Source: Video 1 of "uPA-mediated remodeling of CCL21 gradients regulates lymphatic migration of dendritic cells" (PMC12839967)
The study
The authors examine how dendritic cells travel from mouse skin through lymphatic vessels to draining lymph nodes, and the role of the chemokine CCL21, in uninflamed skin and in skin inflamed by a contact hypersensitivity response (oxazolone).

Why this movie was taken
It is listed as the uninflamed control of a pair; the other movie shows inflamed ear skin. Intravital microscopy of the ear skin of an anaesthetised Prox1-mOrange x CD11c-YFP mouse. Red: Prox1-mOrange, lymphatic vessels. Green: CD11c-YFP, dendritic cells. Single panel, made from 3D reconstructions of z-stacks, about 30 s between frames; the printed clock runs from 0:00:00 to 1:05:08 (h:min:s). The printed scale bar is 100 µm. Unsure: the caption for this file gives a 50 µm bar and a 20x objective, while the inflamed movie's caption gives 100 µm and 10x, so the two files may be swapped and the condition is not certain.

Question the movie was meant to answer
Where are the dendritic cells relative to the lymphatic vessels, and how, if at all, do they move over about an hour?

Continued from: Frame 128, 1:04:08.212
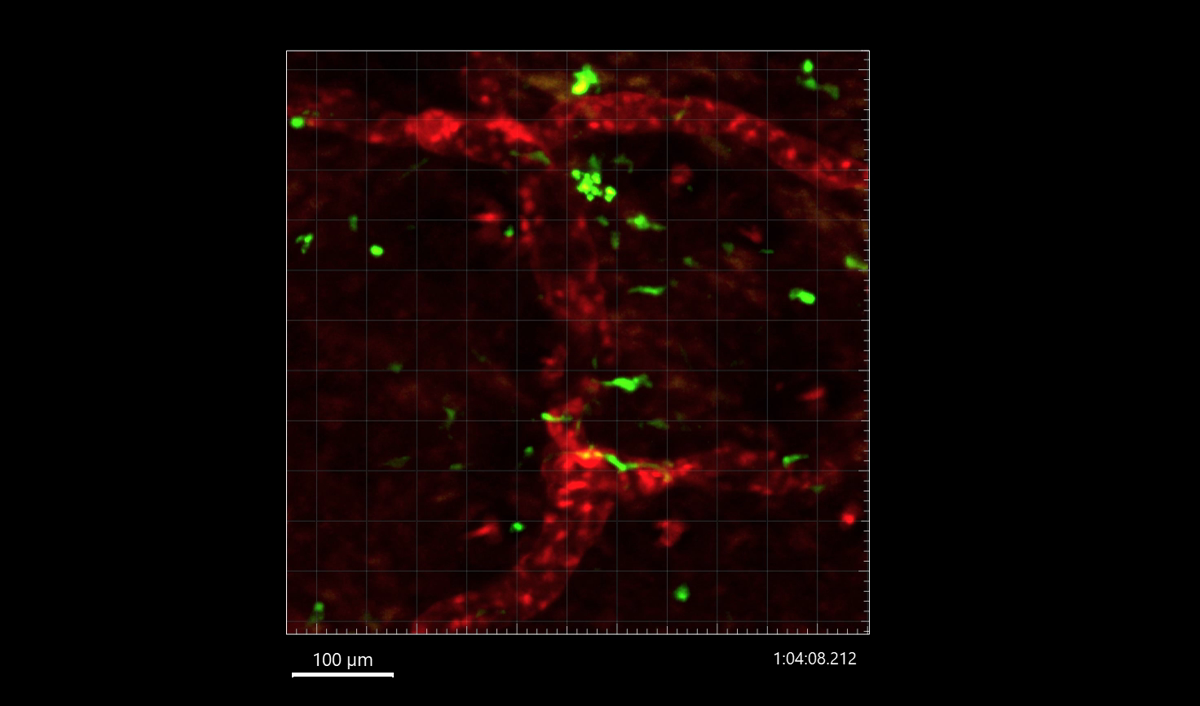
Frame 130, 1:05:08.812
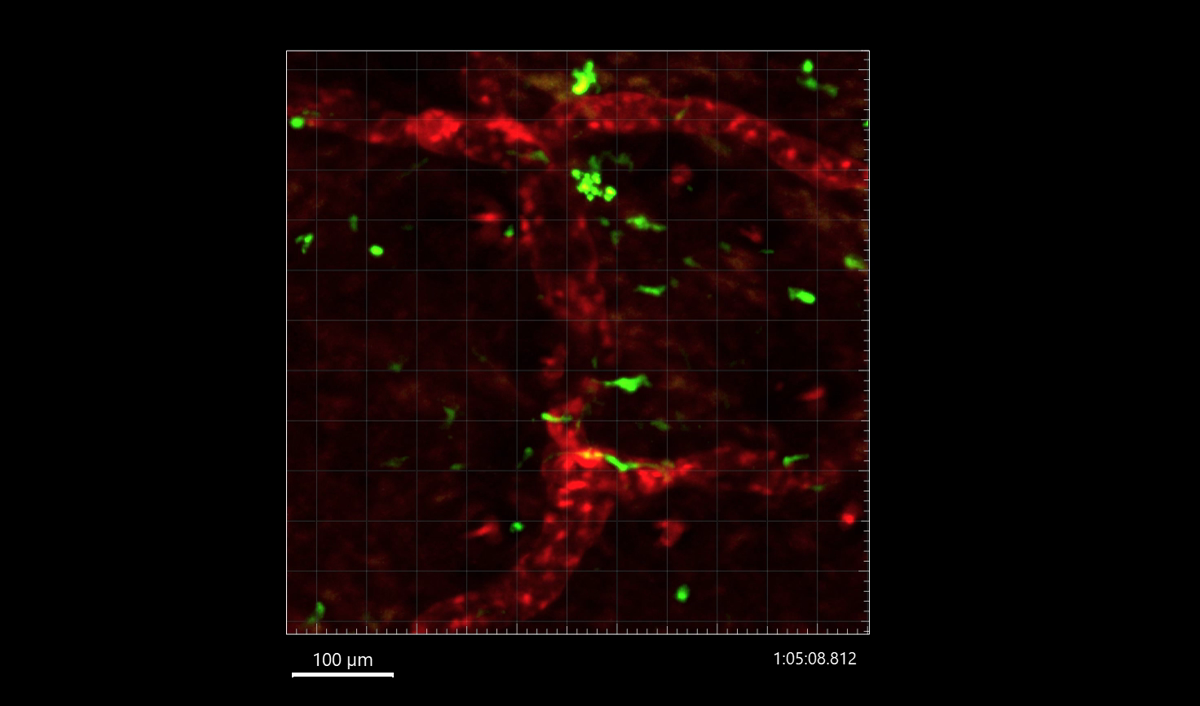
In this last minute the CD11c-YFP cells remodel faster than they travel. One interstitial spindle beside the connecting vessel draws in its vessel-side end by roughly 8 µm while its other end stays put, probably actomyosin retraction of a failed front. The cell near the lower junction gathers its bulk into a wedge, with its thin tip still at the lymphatic edge, so it remains attached or probing rather than entering. On the opposite side of the vessel, the compact cell that crossed the neck draws out a short tail. Another cell comes into view beside the far upper vessel, at the limit of the field.

The chain along the lower branch and the process across the wall above it persist unchanged. Over the hour, most CD11c-YFP cells lie in the interstitium and probe or crawl intermittently, with frequent reversals. Of the few that overlapped vessels, several ended outside them and one moved onto the wall and stayed. The movie shows no proven entry or shared flow, and cannot itself settle which skin condition this is.

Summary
Skin dendritic cells search the dermis by extending and retracting protrusions, probably actin-driven. In other work, CCL21 on lymphatics guides CCR7-bearing cells to the wall, which they cross before crawling in the lumen. Here the mOrange vessel network stays fixed for 65 minutes while CD11c-YFP cells behave individually. Many are stationary; others pause, protrude and crawl, typically at 1–4 µm/min by the printed bar, which the roughly 15 µm rounded cells support.

Cells that overlap a vessel often leave it. One quits the lower branch near 0:09 and travels on until it leaves view after 38:22. The far-end cell slides obliquely past the upper vessel's wall between 12:37 and 38:22. A cell crosses the neck above the lower junction between 21:12 and 55:33. The branch-point cell crosses the upper vessel's outline by 1:04:08. In the opposite sense, a spindle at the lower junction shifts its whole body across the vessel edge by 46:57, retracts its tail by 55:33 and remains on the wall. In the interstitium, cells reverse often, although two neighbours finish about 50–60 µm nearer the connecting vessel.

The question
Most CD11c-YFP cells lie in the interstitium, some beside lymphatics, and a few overlap them, chiefly at the lower junction and along the upper vessel (0:00:00, 12:37, 1:05:08). Movement is intermittent, varied in direction and often reversed, with some crawling along or across walls. A local net approach to the connecting vessel means I would not exclude a weak CCL21 bias. Entry is never demonstrable; the lower-junction spindle is the one good candidate.

The movie answers partly. Interstitial position and movement are clear, but projection cannot separate cells inside the lumen from those above or below it. The companion movie, captioned inflamed, starts with about four times as many YFP-bright bodies per area, so this sparser field fits uninflamed skin. One pair of fields cannot prove the condition, establish a resting baseline or test CCL21.

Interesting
1. The cluster beside the upper branch point becomes a heap of small beads between 0:00:00 and 1:05:08 without travelling, and a cell at the other end of the upper vessel rounds up beside small YFP-bright specks. These could be dying cells, or macrophages holding YFP-bearing debris. The changes are clear; the cause is a guess. Annexin V or a caspase reporter, plus macrophage markers, would help separate these.

2. Four cells that overlap lymphatic outlines, including the branch-point cell after a path of roughly 50 µm, end outside them. In inflamed ear skin, dendritic cells were never seen to exit capillaries [PMC6440485], so these probably crawled over or under the vessel. That is a guess, and it means overlap should not be counted as entry, even for the spindle. Single z-sections with labelled basement membrane and luminal tracer would resolve it.

3. Several compact CD11c-YFP cells hold position throughout while others crawl. They may be resident macrophages, resting dendritic cells or damaged cells. Their immobility is clear, their identity unknown. Staining for CD64, MHCII, CCR7 and viability after imaging, matched to tracks, would test this.

